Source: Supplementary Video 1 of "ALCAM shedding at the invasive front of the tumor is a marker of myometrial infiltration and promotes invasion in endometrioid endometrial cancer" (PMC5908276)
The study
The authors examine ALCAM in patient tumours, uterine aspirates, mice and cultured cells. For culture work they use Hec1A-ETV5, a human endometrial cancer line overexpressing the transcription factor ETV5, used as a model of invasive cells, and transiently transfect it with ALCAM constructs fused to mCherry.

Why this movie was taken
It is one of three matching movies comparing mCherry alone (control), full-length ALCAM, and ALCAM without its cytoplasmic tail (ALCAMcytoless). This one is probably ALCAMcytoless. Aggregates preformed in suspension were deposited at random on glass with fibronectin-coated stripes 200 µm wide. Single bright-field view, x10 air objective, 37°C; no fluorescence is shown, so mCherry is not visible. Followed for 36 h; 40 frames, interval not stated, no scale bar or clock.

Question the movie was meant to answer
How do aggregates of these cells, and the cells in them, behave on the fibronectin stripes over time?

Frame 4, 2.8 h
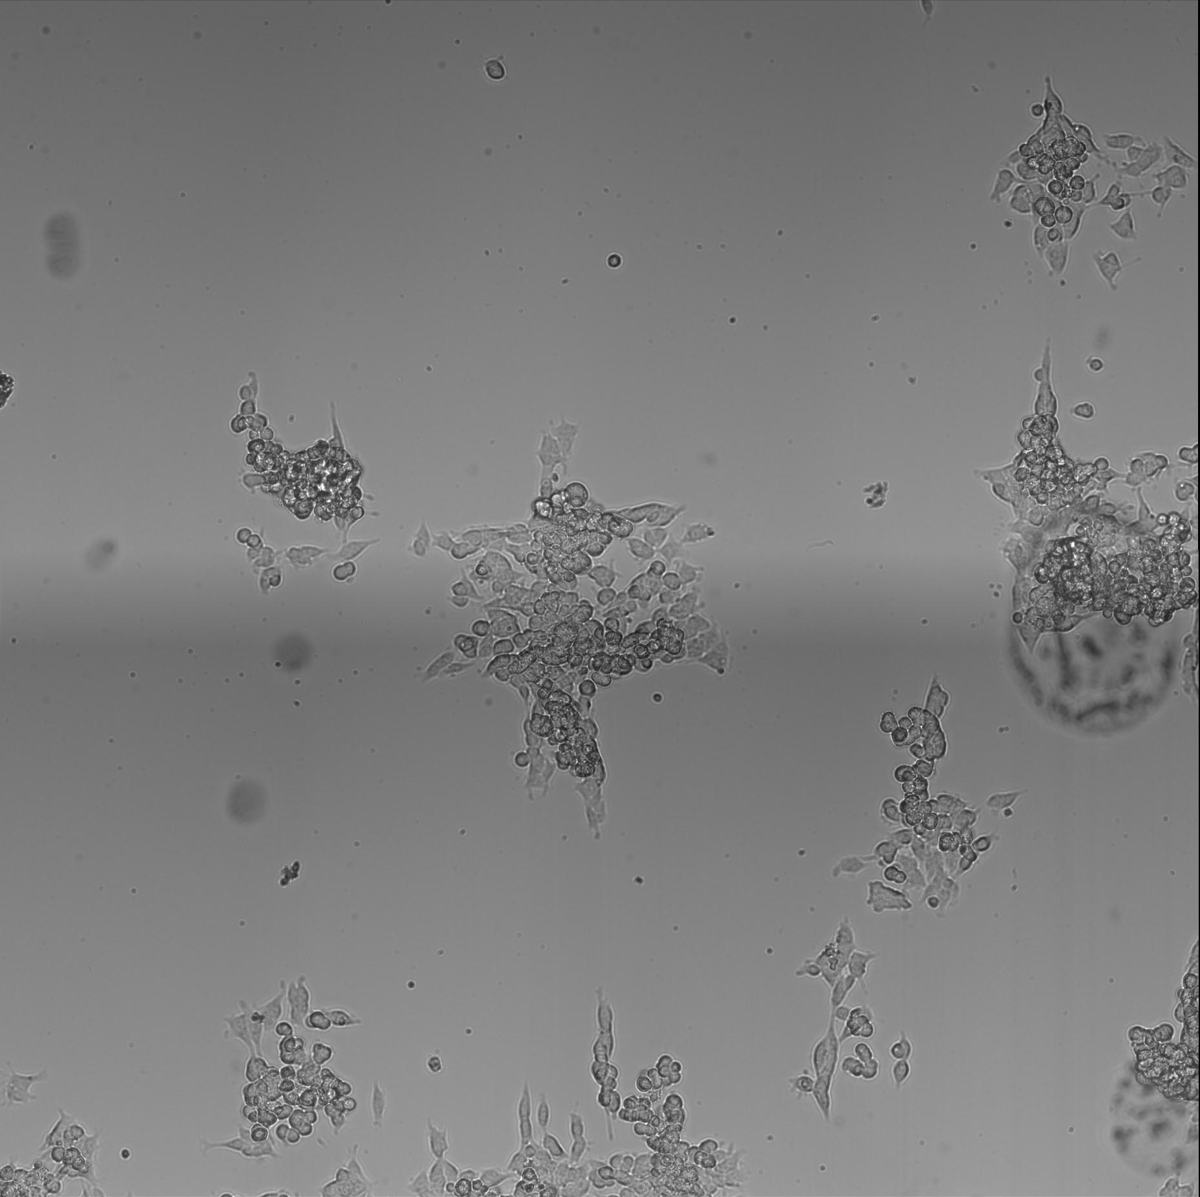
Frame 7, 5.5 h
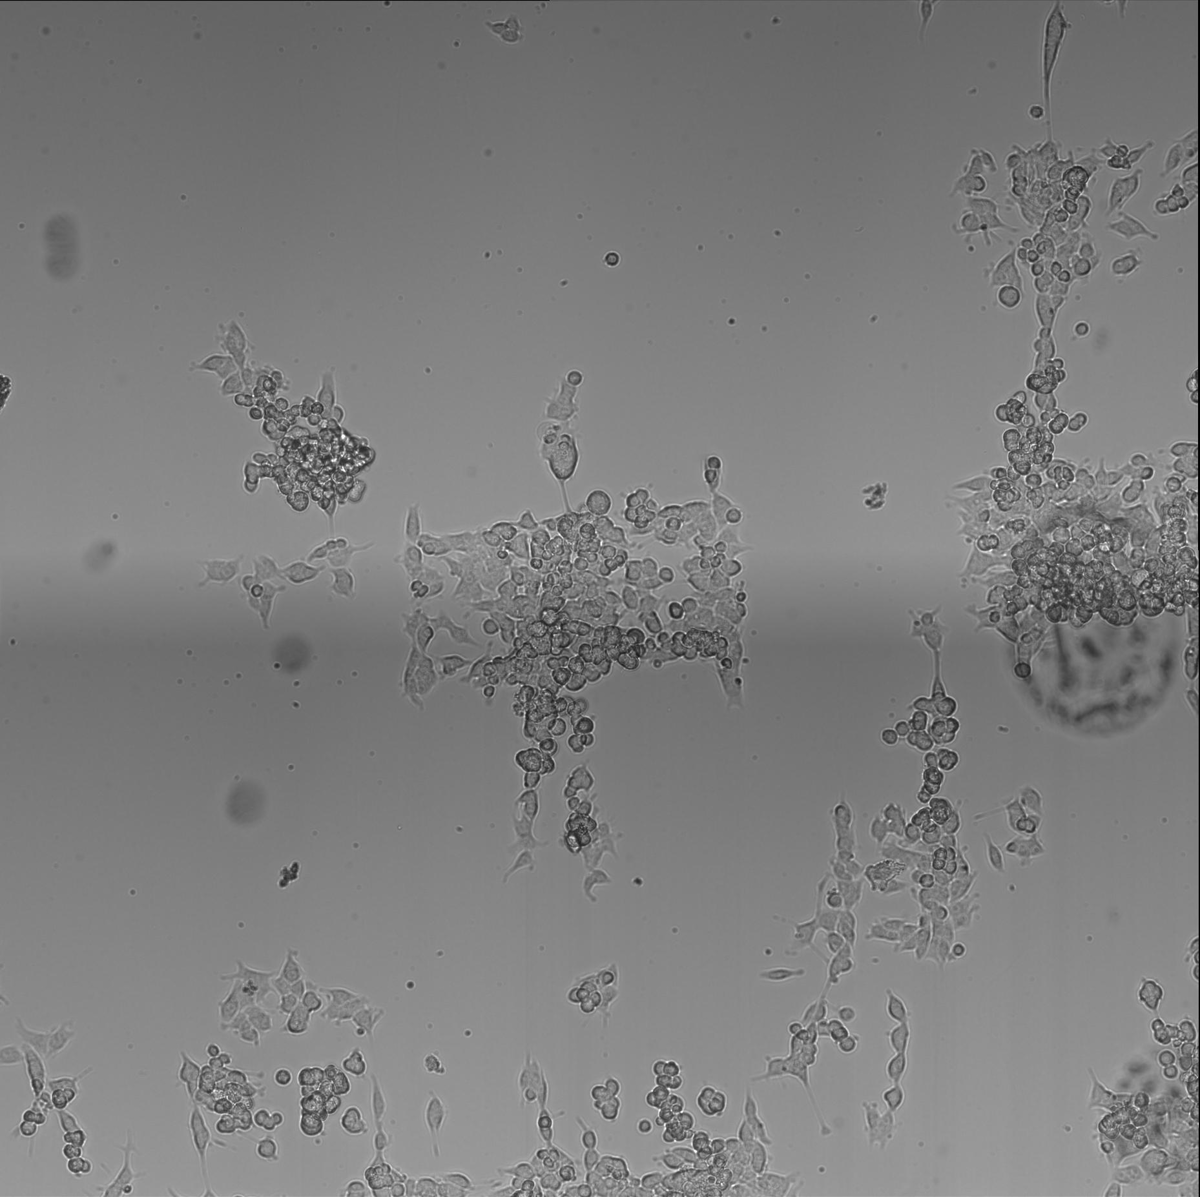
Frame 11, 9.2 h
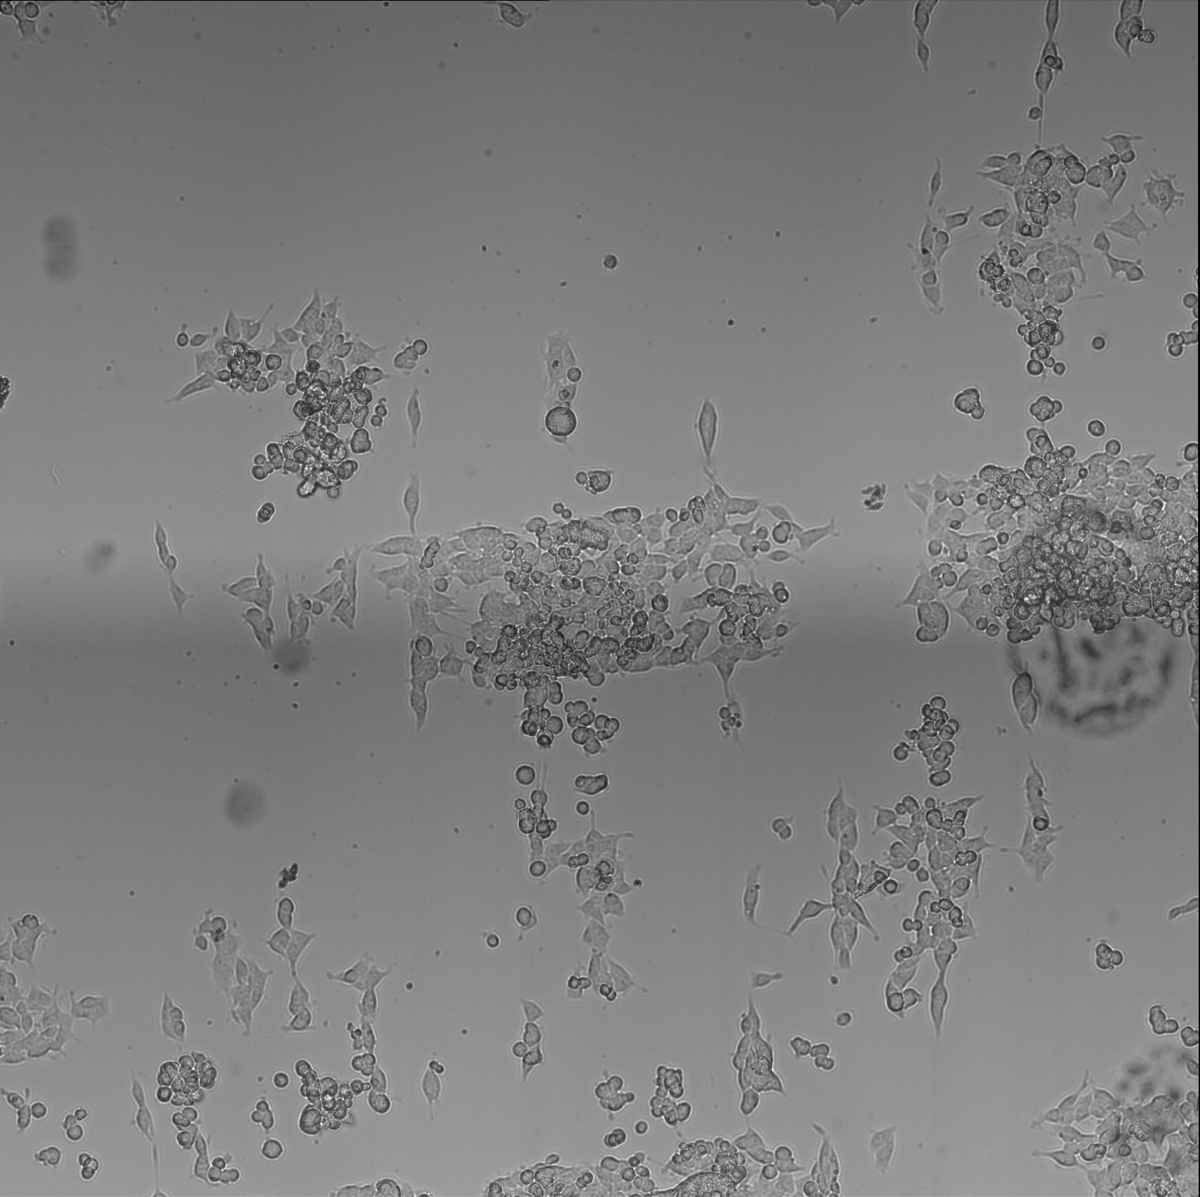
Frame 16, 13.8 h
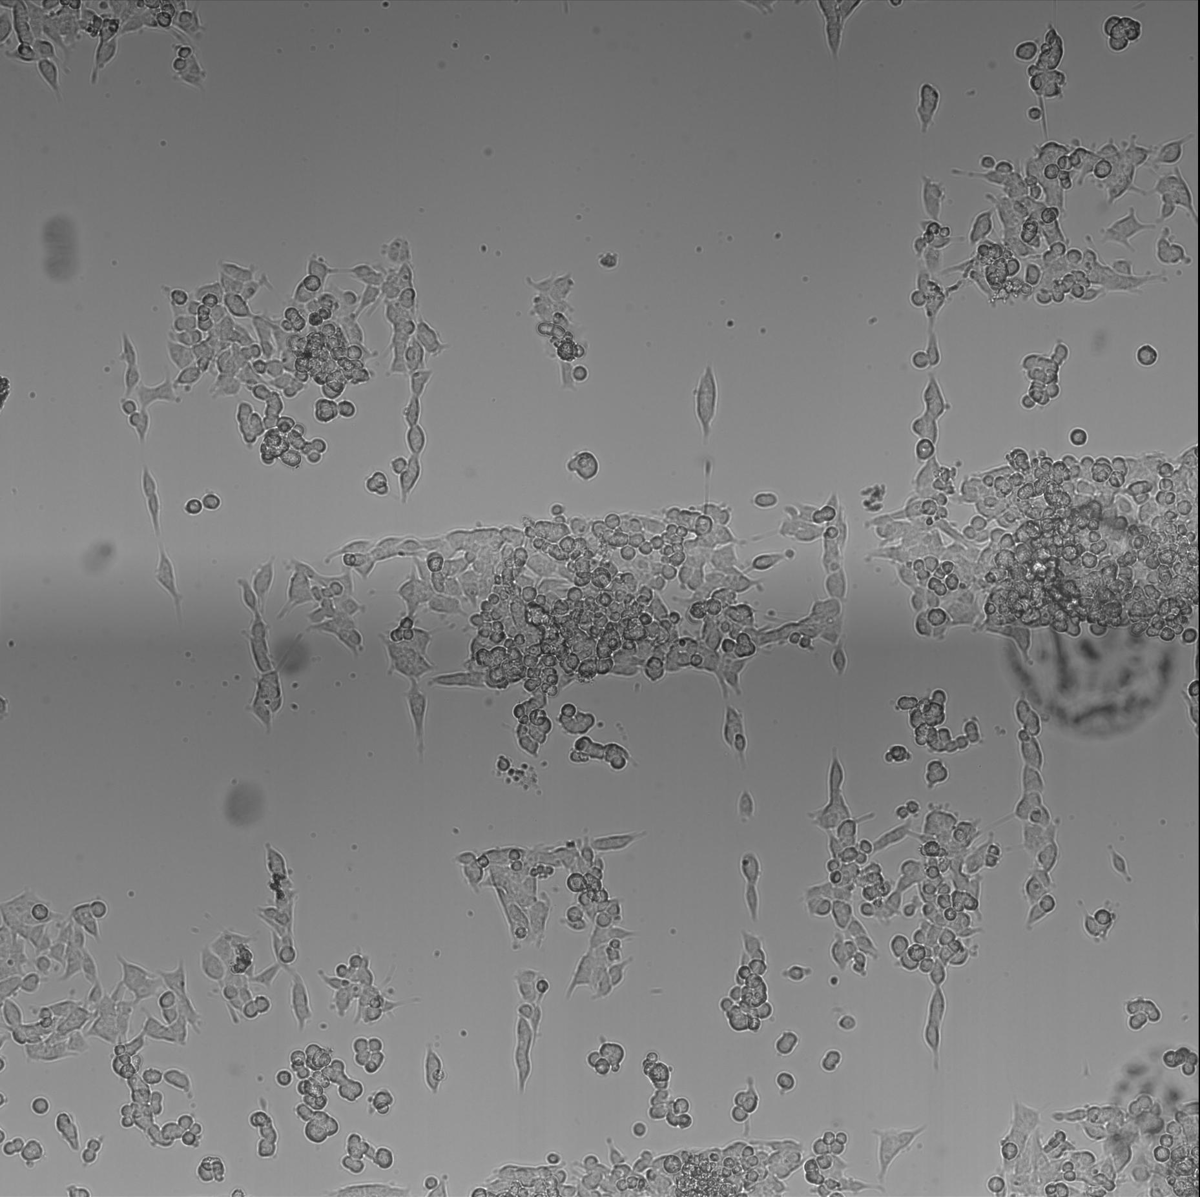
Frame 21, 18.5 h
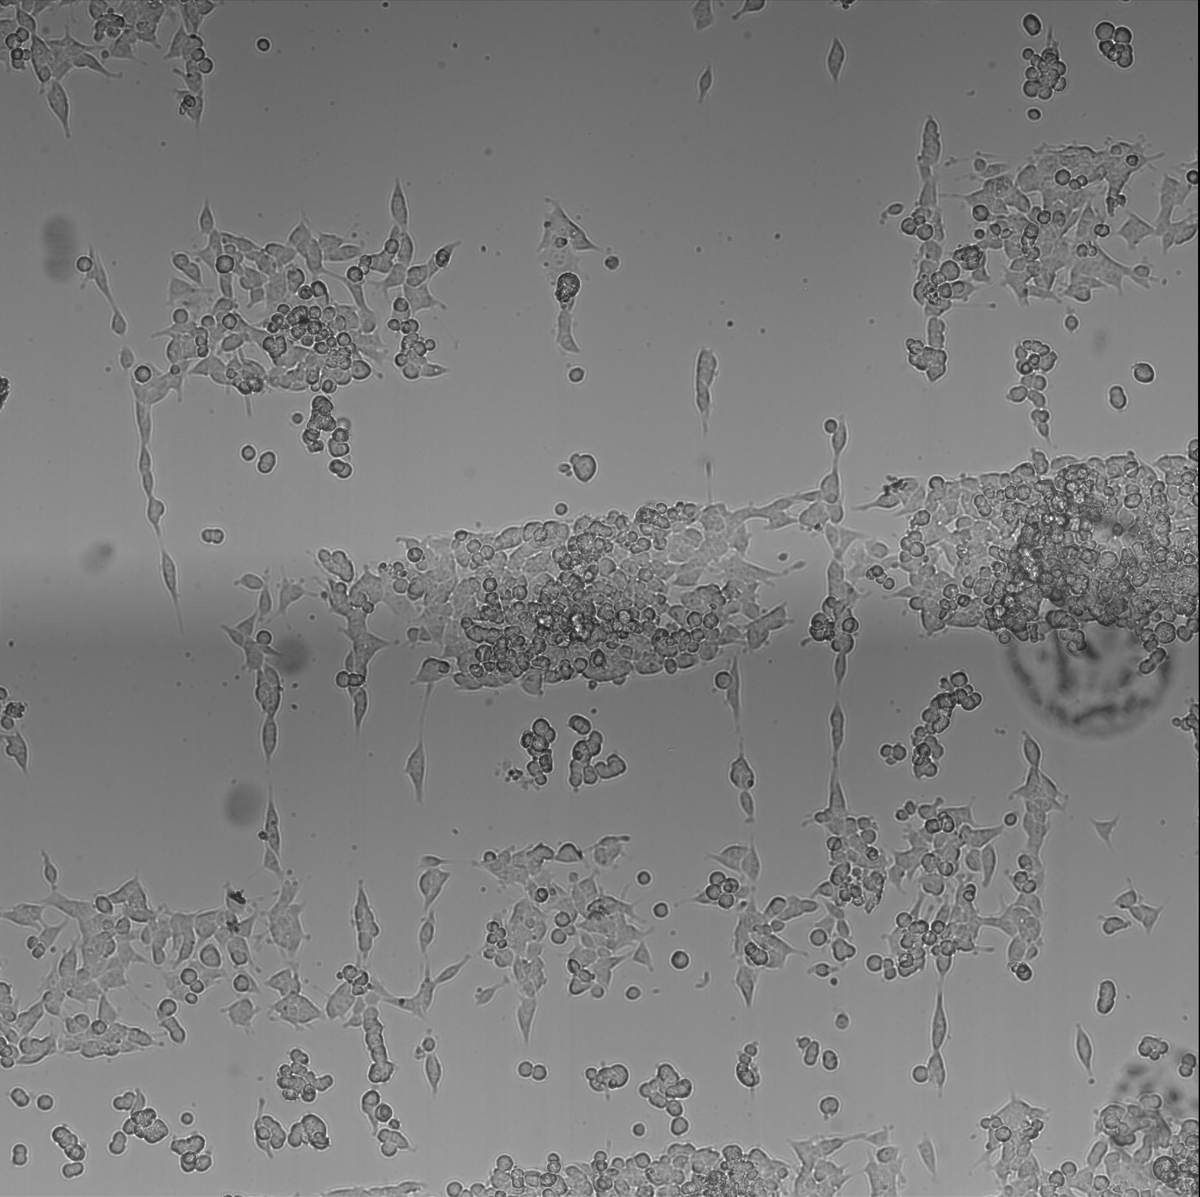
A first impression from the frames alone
The cell that fragments sits where a strand from the band had just ended, so loss of its link and death fall within about two hours. The notes call this a solitary rounded cell. Traced back, a stretched cell at the band's lower border reaches down to this spot at 7.4 h, and at 9.2 to 11.1 h its stalk ends in a compact dark body at almost the same place. By 12.0 h the link is gone and a rounded cell remains; by 12.9 h it is a scatter of small bodies. Inference: anoikis usually takes longer, so the tip cell may already have been dying when it let go, or tension damaged it as the strand snapped. Link failure could then be a result of death as well as a cause. It is one event, sampled about hourly.

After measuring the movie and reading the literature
Strand-tip cell death is not shown
At the end of one strand of cancer cells a rounded body lost its link and appeared to break up, but an hour later a spread cell filled the same spot and soon touched the strand again, so the movie does not show that losing the link went with the death of the tip cell.

Whether a cell died at the strand tip cannot be settled here: there is no death marker, no nuclear marker, and frames are 55 minutes apart. What can be said is that the proposed pairing of link loss with death of the tip cell is not supported.

The first reader's pictures are real. A stalk joins the band to a tip body from 7.4 to 11.1 h. At 12.0 h the stalk is gone and the body is round; at 12.9 h there is a cluster of small bodies with loose pieces. Drift does not explain it.

The neighbouring frames change the meaning. At 13.8 h a spread spindle cell fills the same footprint, and by 14.8 h it touches the strand again. A similar cluster appeared at 9.2 h, while the link was whole, and was followed by a spindle at 10.2 h. At 12.9 h a pale spread piece with a tail lies beside the bodies.

I viewed all 53 listed rounding events. Of 17 other distinct cases that involved spread or strand cells, 9 ended as spread or spindle cells, and one cell that left its strand stayed round and whole for at least four frames. One round body riding on a spindle broke up while the spindle survived. This is a descriptive count by one reader.

I think a living cell stayed at this tip (about 80%). Either it rounded, blebbed or divided and respread, or a second body on top of it broke up; the movie does not separate these. Rounding and blebbing are known in dividing cells, and neighbours clear dead cells. The cell at the stalk's base was round at 12.0 h and a pair at 12.9 h; that its division withdrew the stalk is an inference from one case.

Evidence against me: the loose pieces look like real fragments, and although one dead cell's debris stayed for some 13 h, pieces shed by another vanished within a frame. Death followed by replacement remains possible (about 20%), although the nearest other cells were about 50 px or more away, farther than the spindle usually moved per frame.

The searched text does not discuss the event; it mentions transient contacts in control cells. Figure 4D labels what looks like this field as the mCherry control. The other two movies lack comparable strands and are a weak test.

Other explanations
1. Whole tip cell dies, debris goes, and another cell moves in within 55 min; about 20%. For: coarse sampling; loose pieces; shed pieces vanish quickly at (585,475). Against: nearest other cells in f15 are about 50 px above and nearly 100 px below, the lower one is separate in f16, and the spindle usually moved about 5-25 px per frame; the pale piece and footprint persist.
2. Anoikis or tension damage after link loss: a cause within rival 1, under 5%. Untested. Against: similar bodies in f11 precede link loss; the link returns; matrix loss is not shown; 1 of 1 cell clearly seen leaving its strand, at (711,77), stayed whole for at least four frames.
3. Dying before letting go (the first reader's preferred order): also within rival 1. For: multi-body picture in f11 before link loss. Against: spindle in f12 and from f16.
4. Merging with the other fragmenting cell, (525,775), solitary for about 3 h before it broke up and with no strand: possible, not testable.
5. Drift, focus or repeated frames: rejected.

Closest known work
Nearest opened: PMC7423972 (passages): adherent cells at mitosis lose focal adhesions, round up, stay on retraction fibres, and bleb at the poles on division. Same: rounding, attached tail, transient blebs, respreading. Differs: no strand link; our event has loose pieces and no nuclear marker. PMC12528690 (passages): apoptotic adherent cells retract, bleb and leave material cleared by neighbours; fits version b, but there death was induced and marked. PMC5712531 (passages): review, epithelial cells clear dead neighbours, though non-professional phagocytes can take hours; speaks against fast uptake. Abstract only: PMC10104879 (mitotic cells lower matrix adhesion but strengthen cell-cell adhesion, a check, which speaks against simple link loss at mitosis) and PMC5505699 (mitosis-driven entosis). Searches on tip detachment and this cell line gave nothing closer in their returned hits. Left as new: nothing established; only the unproven idea of a link re-forming through a survivor.

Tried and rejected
Blob-cluster detector as a death counter: finds this event and the debris control, but 182 hits in the main movie, most of the viewed ones healthy clumps or particles, so no death rate. Patch correlation: uninformative. Rounding list of 53 includes clumps, repeats and fixed dirt; hence the by-eye subset of 17, which is descriptive only. My earlier argument that true debris always stays in place was narrowed after a second cell's pieces vanished within a frame.

